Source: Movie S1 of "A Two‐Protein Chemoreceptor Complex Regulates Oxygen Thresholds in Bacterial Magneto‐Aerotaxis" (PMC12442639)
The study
The authors delete chemoreceptor genes in the magnetotactic bacterium Magnetospirillum gryphiswaldense, which swims with flagella and carries chains of magnetic iron crystals, and test how the mutants respond to oxygen and to magnetic fields.

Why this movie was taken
It illustrates the microcapillary aerotaxis assay with wild-type cells only. A flat glass microcapillary is filled with cell suspension; oxygen diffuses in from the air-liquid interface (meniscus) and the cells consume it by respiration. The geomagnetic field is cancelled (zero field) to exclude magnetic effects. Dark-field microscopy at 100× magnification, no fluorescent marker: material that scatters light appears bright on a dark background. Single panel. Recorded at 25 fps and shown as a time-lapse at 32× original speed; no clock or scale bar is visible in the frames supplied. The side on which the meniscus lies is not stated in the text available for this movie. The large bright ovals and rings are not identified by the paper.

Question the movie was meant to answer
How does the distribution of wild-type cells along the capillary change over time, if at all?

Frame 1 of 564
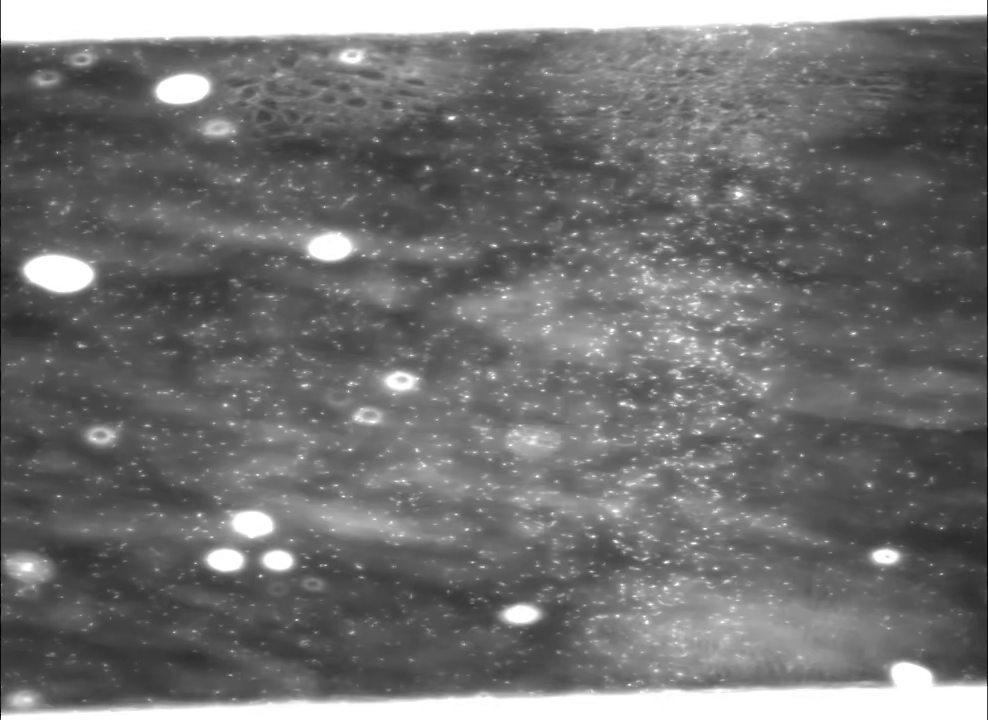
Each scattering point here is probably a *Magnetospirillum gryphiswaldense* cell, a microaerophilic spirillum that swims with a flagellum at each pole and can reverse direction by switching flagellar rotation. In bacteria of this kind, chemoreceptors signal through the kinase CheA and the regulator CheY to the flagellar motors, so a cell that senses oxygen drifting from its preferred level changes how often it reverses. The magnetosome chain normally aligns the cell like a compass needle. With the field cancelled, that alignment is removed and oxygen sensing has to guide the population.

The suspension makes its own gradient, since oxygen enters at the meniscus while respiration uses it up. Cells that prefer low oxygen should then collect where supply and consumption give a suitable concentration, and the movie tests whether they do.

The population is already uneven. Cells are scattered throughout the space between the glass walls, but they are denser in a broad, ragged zone spanning the capillary, with sparser cells on both flanks. This could be an early aerotactic band or unevenness left from filling, and one frame cannot separate them. The meniscus is not identifiable, so the gradient's direction is unknown. The diffuse haze and large ovals are not resolvable as single cells, so I don't count them.

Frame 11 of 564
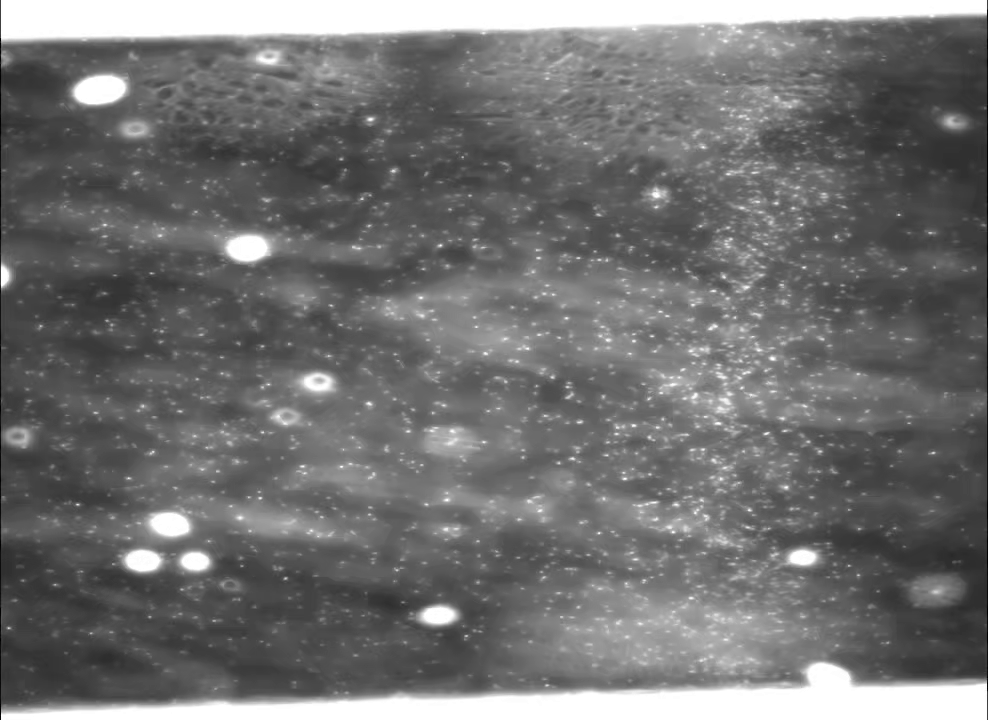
The wild-type cells now behave as a band that travels along the capillary. Measured against the fixed ovals and rings, the dense zone shifts steadily away from the trio of ovals and toward the dark, sparsely populated flank. The field of view itself jumps the other way just before this frame, which hides part of the advance. The zone also becomes a more continuous strip from wall to wall, while many scattered cells remain behind it.

All this takes only about 13 s of real time, if the 32× speed applies evenly. Respiration may be drawing down oxygen so that the preferred concentration retreats toward the meniscus, with cells following by adjusting their reversals. That would put the meniscus on the side the band is approaching, but this is a guess. Liquid flow could also carry the band, and ovals stuck to the glass would not reveal it. Static unevenness from filling now looks less likely.

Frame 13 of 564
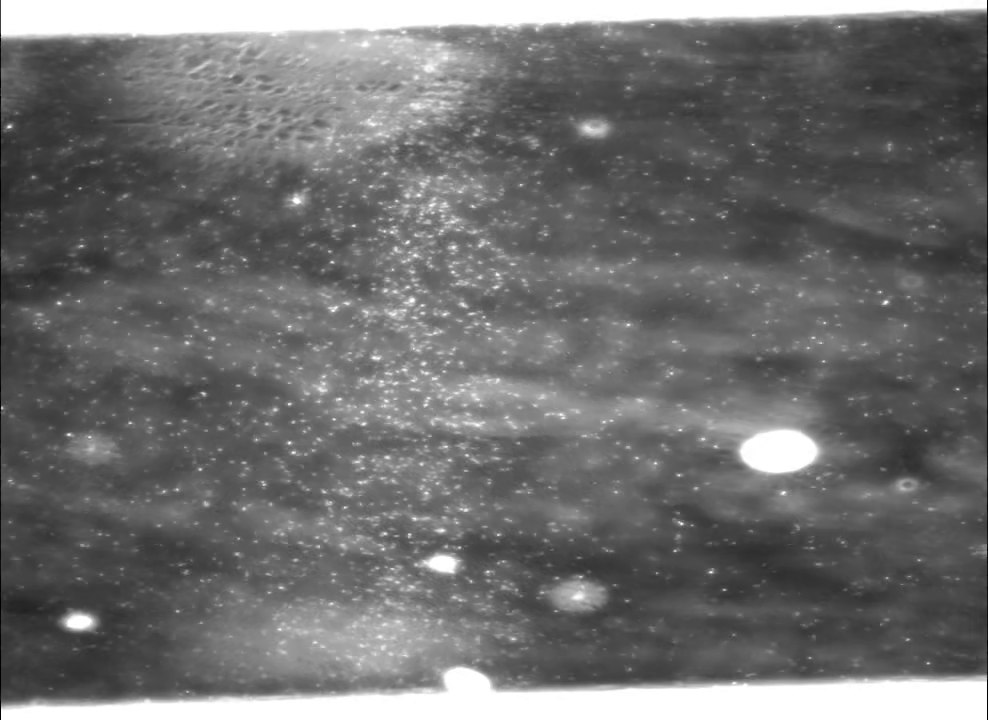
The cells keep advancing as a loose band in the same direction as before. Relative to the marks fixed on the glass, the dense zone has moved a little further and now surrounds the small bright oval near the lower wall, which it was only just reaching. Most of its apparent backward jump is a shift of the field of view, since the fixed marks jump with it. The band looks neither clearly denser nor sharper.

The shift exposes more of the capillary ahead, where scattered points extend well beyond the band and no meniscus is visible. Some are probably free cells, but stuck cells or debris would look the same. If oxygen enters from that side, its source lies further on. A diffuse band with points on both flanks suggests that many cells have not yet settled at one oxygen level, probably because individual runs carry them in and out of the preferred zone before they reverse. Flow remains possible, because single cells cannot be followed between frames about 1.3 s apart.

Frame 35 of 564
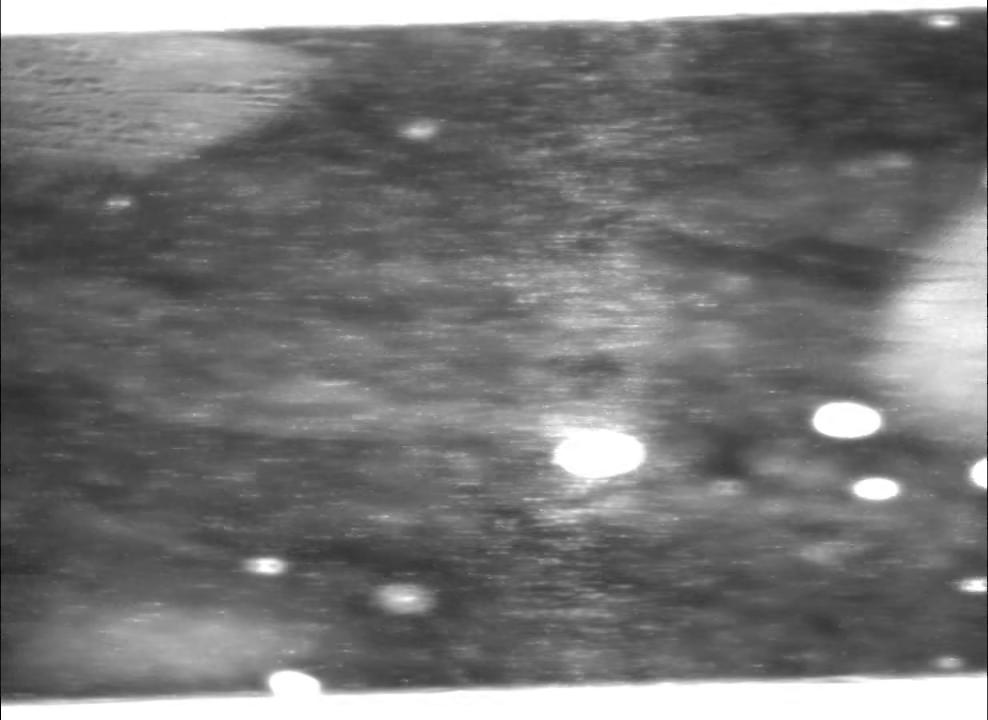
The wild-type cells advance as one coherent front, which favours collective tracking of a moving oxygen level over random spreading. While the glass marks stay still, the band crosses open fluid at a nearly steady pace and reaches the large oval, covering roughly half the capillary's width in about 28 s. If this tube is about 1 mm wide, as in other assays of this species (PMC13154873), that is nearly 20 µm/s, close to the mean swimming speeds of 16 to 22 µm/s reported for its cells (PMC4077765). A mild bias in reversals could hardly carry a population that fast, so either most runs must point forward, these cells swim faster, or liquid flow helps.

The front is steeper than the tail, where many cells lag. Probably cells that run ahead meet too much oxygen and reverse, while those left behind in depleted fluid turn back less effectively.

The cells near both side walls keep pace, which weakly argues against simple flow, since drag slows fluid there, but does not exclude it. The band is slanted, its upper part leading its lower part by about a twentieth of the width, so the preferred oxygen level may not lie squarely across the tube. Some points ahead stay fixed as the band approaches, so they are stuck cells or debris. The streaking in the latest frame is the field sliding, and the bright patch ahead cannot yet be called the meniscus.

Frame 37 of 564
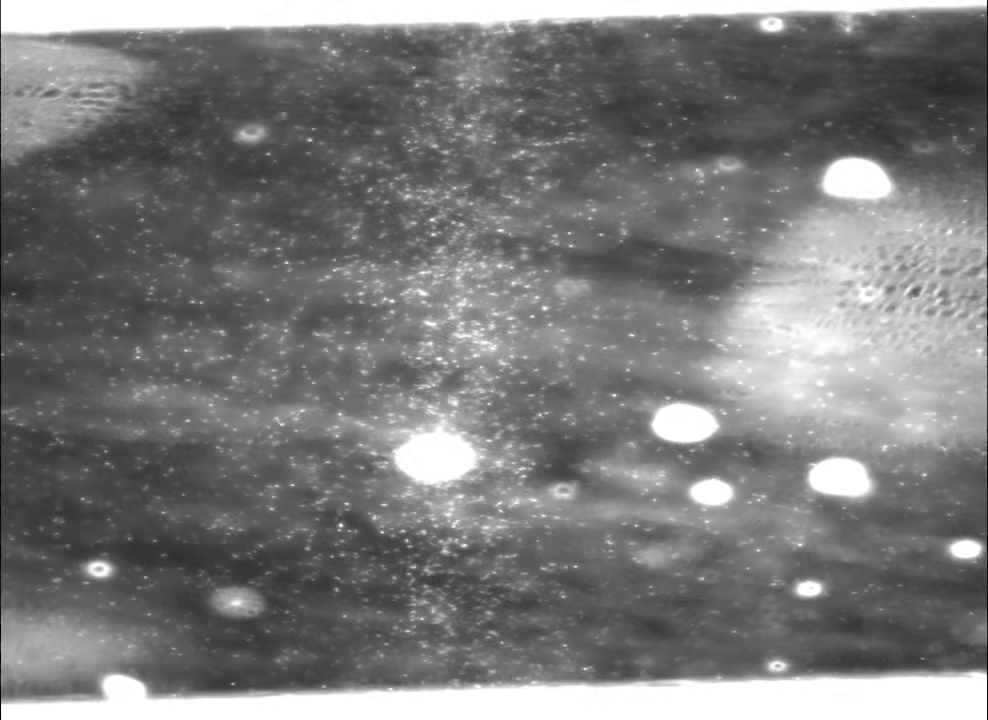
The wild-type cells hold together as a band and keep moving the same way without a pause. The field slid by much more than the cells moved, but judged against the large oval the dense zone gains about 5% of the capillary width in roughly 2.6 s. All parts of the band, from wall to wall, share in that gain, and the pace matches the earlier run, so whatever drives the migration has not weakened.

Single points reappear in the fluid just ahead now that the streaking from the slide has ended, so they are no evidence that cells have newly run out in front.

The patch ahead is probably not the meniscus. It stays fixed relative to the ovals, scattered points lie across it, and a similarly textured patch sits behind the band, so it looks more like residue on the glass. If oxygen enters from this side, its source is still beyond view.

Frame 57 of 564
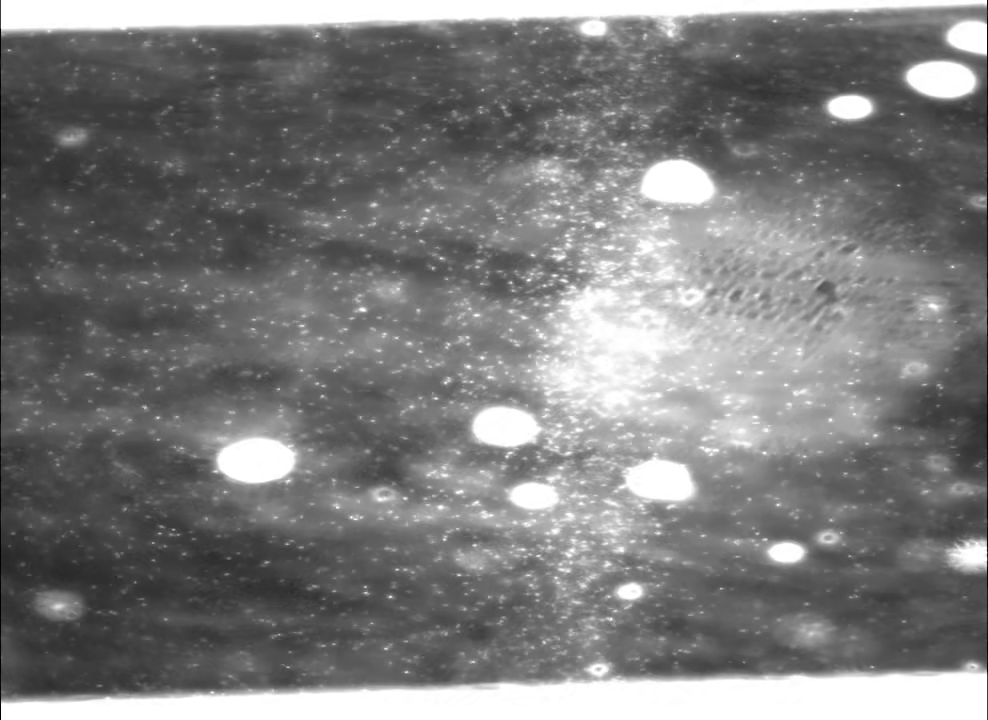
The wild-type band is still migrating, with no sign that it has reached a stable oxygen level. Over about 26 s it covers roughly another half capillary width relative to the fixed ovals, leaving the large oval in its sparse tail, passing the next pair and entering the hazy patch. The pace is close to that of the earlier run. If respiration drives the advance, consumption by the cells still outpaces supply at the band. Slowing would be expected once the two balance.

The band stays coherent from wall to wall, with a fairly steep front and a long tail, whereas random swimming alone would broaden it. Reversals triggered by oxygen changes probably hold it together, though bulk flow is still not excluded. The glare where cells cross the patch is partly haze added to their scattered light, so it is not proof of denser packing. The patch stays put as the band overruns it, supporting residue rather than a meniscus.

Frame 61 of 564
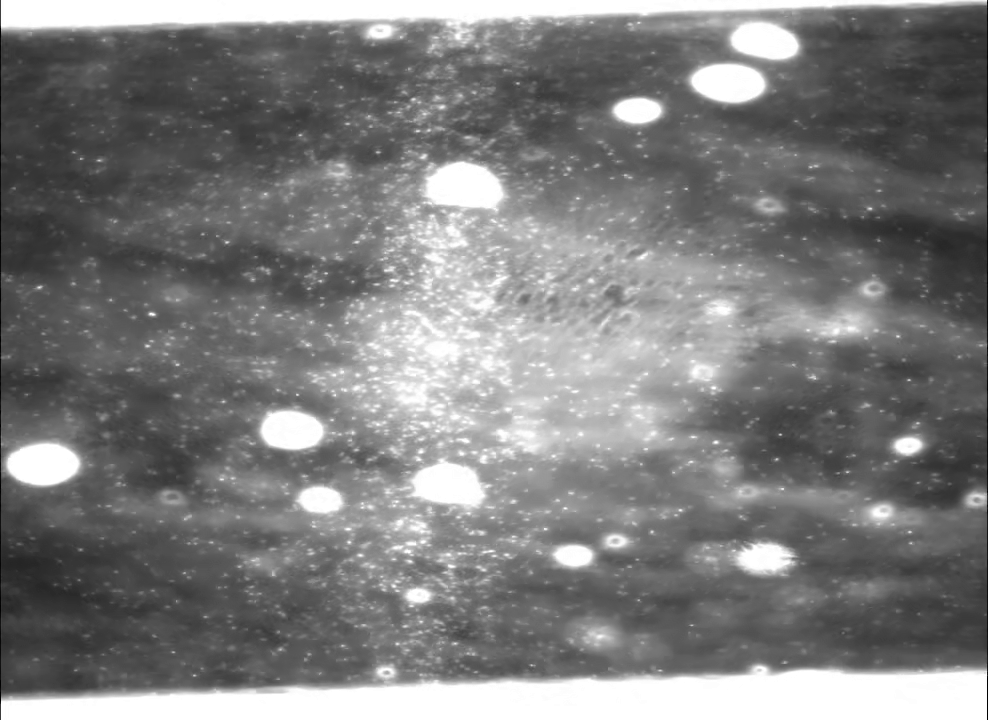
The wild-type band continues its advance through the fixed marks, covering roughly a twelfth of the capillary width in about 5 s. Near the lower wall its densest part was behind the small oval and now almost surrounds it, while in mid-channel it draws closer to the domed oval. That is close to the earlier pace, or at most slightly slower, so there is as yet no clear sign that the cells are approaching a balance between oxygen supply and consumption.

The central cells now resolve as many separate points instead of merging into glare. Most of that change comes as the field slides, so it probably reflects illumination or focus rather than the band dispersing. The cells still span the capillary from wall to wall, with stragglers behind.

The newly exposed fluid ahead contains scattered points but no meniscus, so if oxygen comes from that side, its source is still out of view.

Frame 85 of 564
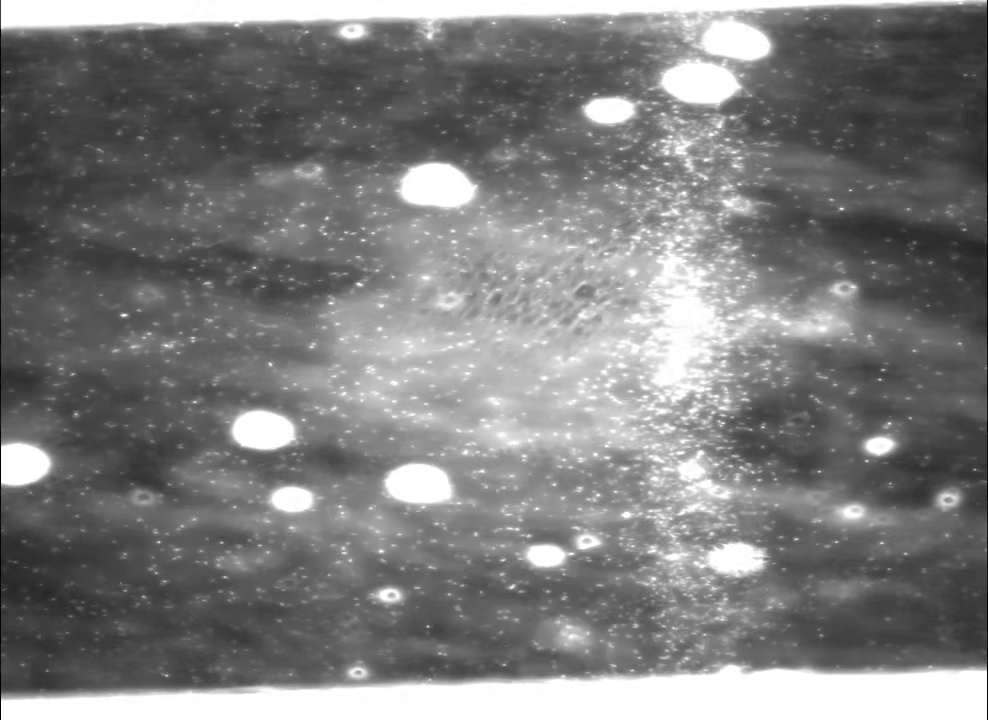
The wild-type cells keep migrating together, but they are now slowing as they gather into a narrower, more continuous band. Over about 31 s the band advances a little over two-fifths of the capillary's width relative to the fixed ovals, leaving the domed oval well behind and reaching the pair near the upper wall. Its pace at the end is about two-thirds of the early one, as expected if oxygen supply begins to catch up with respiration.

The cells form a straighter strip across the capillary, with a shorter tail, and the upper part's lead over the lower part shrinks. Tightening also shows near both walls, outside the haze, so the glare in mid-channel is not its only evidence. Flow or random swimming alone should not concentrate cells this way, so active turning back at both edges is more likely. Denser cells would respire faster locally, probably steepening the oxygen gradient and giving stronger cues for reversal.

Many scattered points remain behind, perhaps stuck cells or swimmers not recruited. No meniscus is visible ahead, so the gradient's direction remains inferred.

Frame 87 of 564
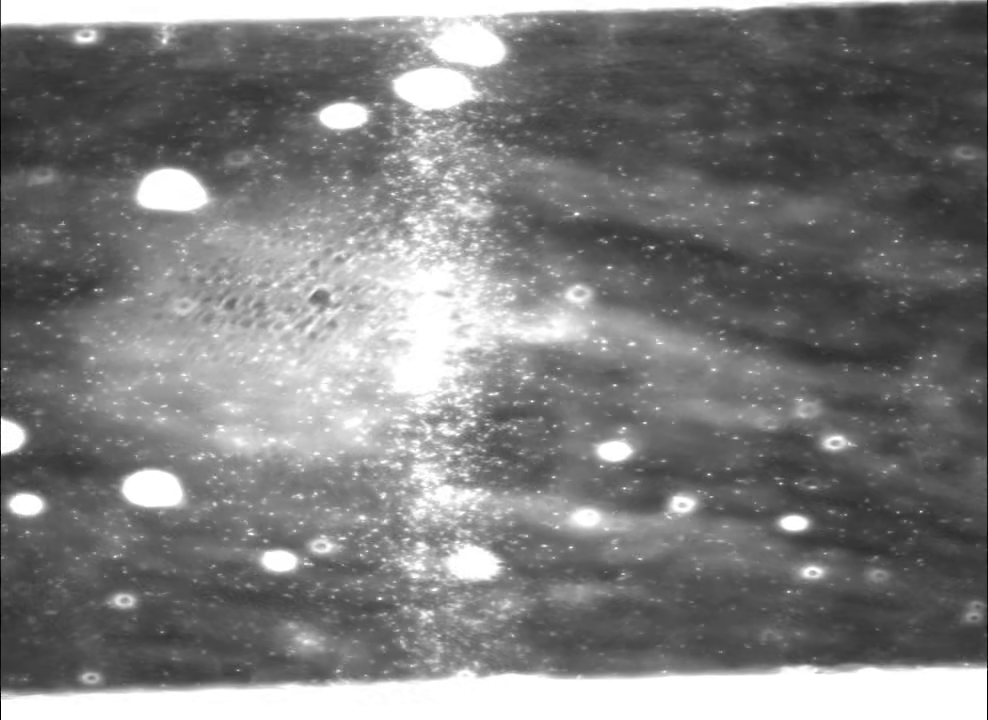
The wild-type cells hold together as one band across the capillary and continue their slowing advance. Relative to the ovals and rings on the glass, the dense zone gains about 2% of the capillary width in roughly 2.6 s. So short a step is near the limit set by the band's ragged edges, but it is about what the recent pace predicts, so nothing suggests a pause. Nearly all the band's apparent backward movement is the field sliding. The stronger mid-channel glare came with that slide, so it does not show that more cells have gathered.

The newly exposed fluid holds only sparse points, and at least one bright one keeps its place beside a fixed ring, so not all are swimmers. Cell density falls sharply from the band to this fluid, probably because cells that overshoot into unsuitable oxygen reverse and return. No meniscus is visible ahead, so the oxygen source, if it lies that way, is still further on.

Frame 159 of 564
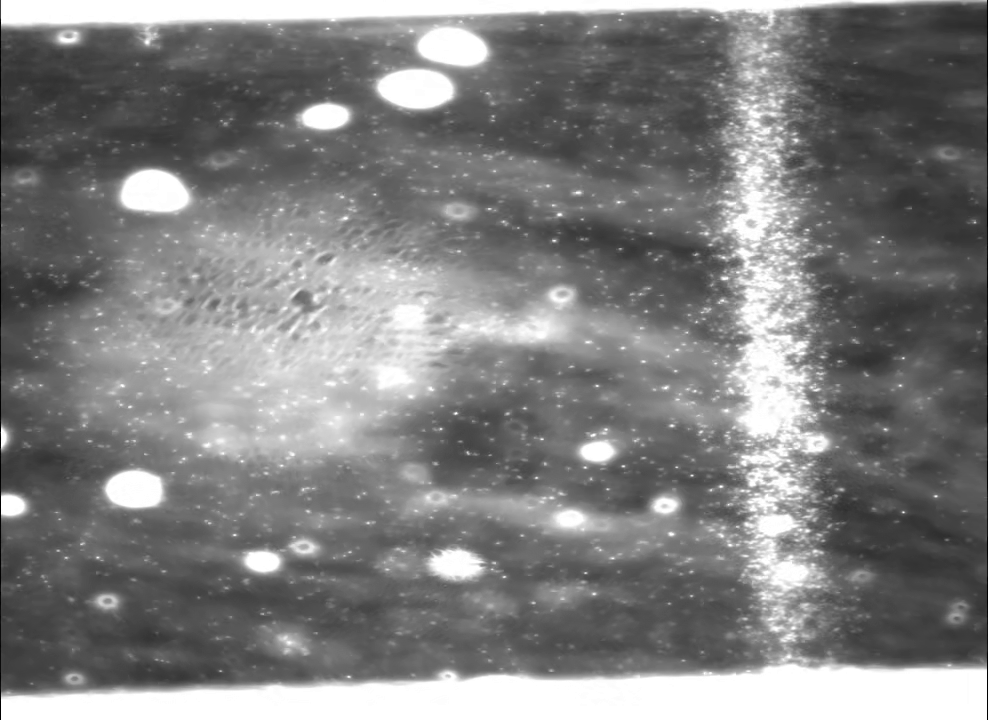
The wild-type band is slowing as it tightens, as expected if respiration is coming into balance with oxygen diffusing in. Over about 92 s the cells advance slightly more than half the capillary width relative to the fixed ovals. Their pace falls steadily, from about a sixth of that width in the first 15 s to only a few hundredths in the last 15 s, so they have not quite stopped. Nearer an oxygen source, a shorter diffusion path would deliver more oxygen to the band, but the meniscus is still out of view.

The cells now form a narrow strip from wall to wall with two fairly sharp edges, and the trailing tail has largely joined it. Probably the gradient has steepened, so cells reverse after shorter excursions on either side. Decaying flow could mimic the slowing, but not readily the narrowing. Scattered points remain behind.

As the cells leave the hazy patch, fixed bright spots remain there, so residue contributed to the earlier mid-channel glare.

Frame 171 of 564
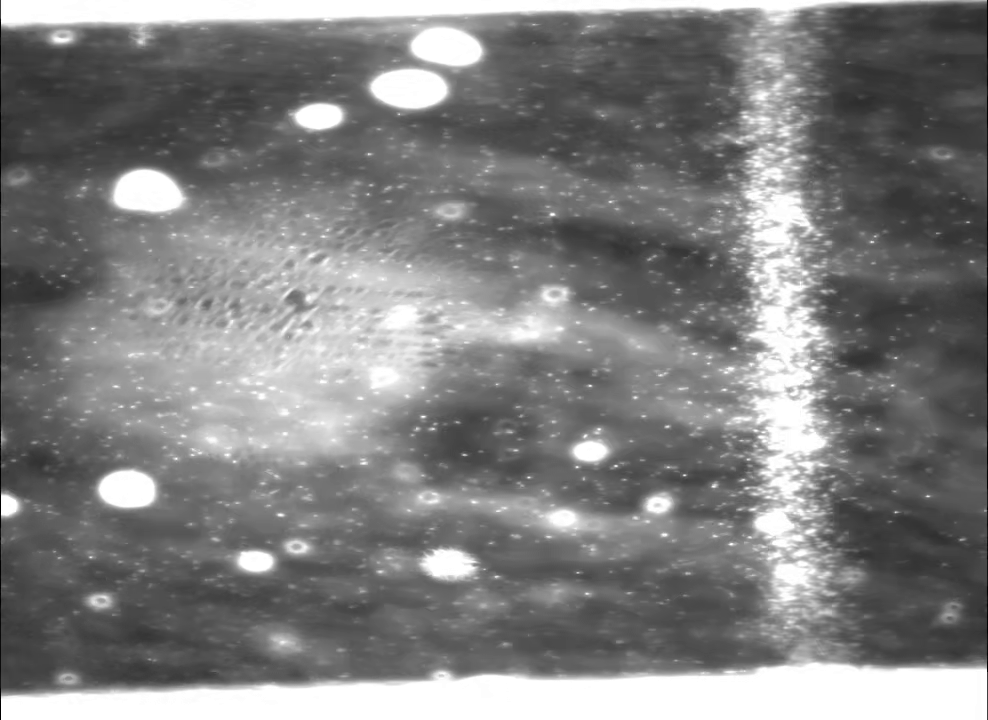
The wild-type band keeps creeping in the same direction while holding its narrow shape. Relative to the glass marks, it gains about 3% of the capillary width in roughly 15 s, so its dense part now covers a fixed ring near mid-channel that previously lay at its leading edge. That pace is about a quarter below that at the end of the last interval, so the cells are still slowing but have not stopped. Oxygen use probably still slightly exceeds supply at the band.

The dense patches inside rearrange between moments, yet both edges persist. Cells are therefore probably swimming back and forth and reversing at each side, with the strip's slow advance reflecting drift of the preferred oxygen level rather than swimming speed. Overlapping cells and changing focus may contribute to this flicker.

The band does not narrow measurably, suggesting that reversals now roughly balance spreading. Scattered points remain on both sides, and the meniscus is still out of view.

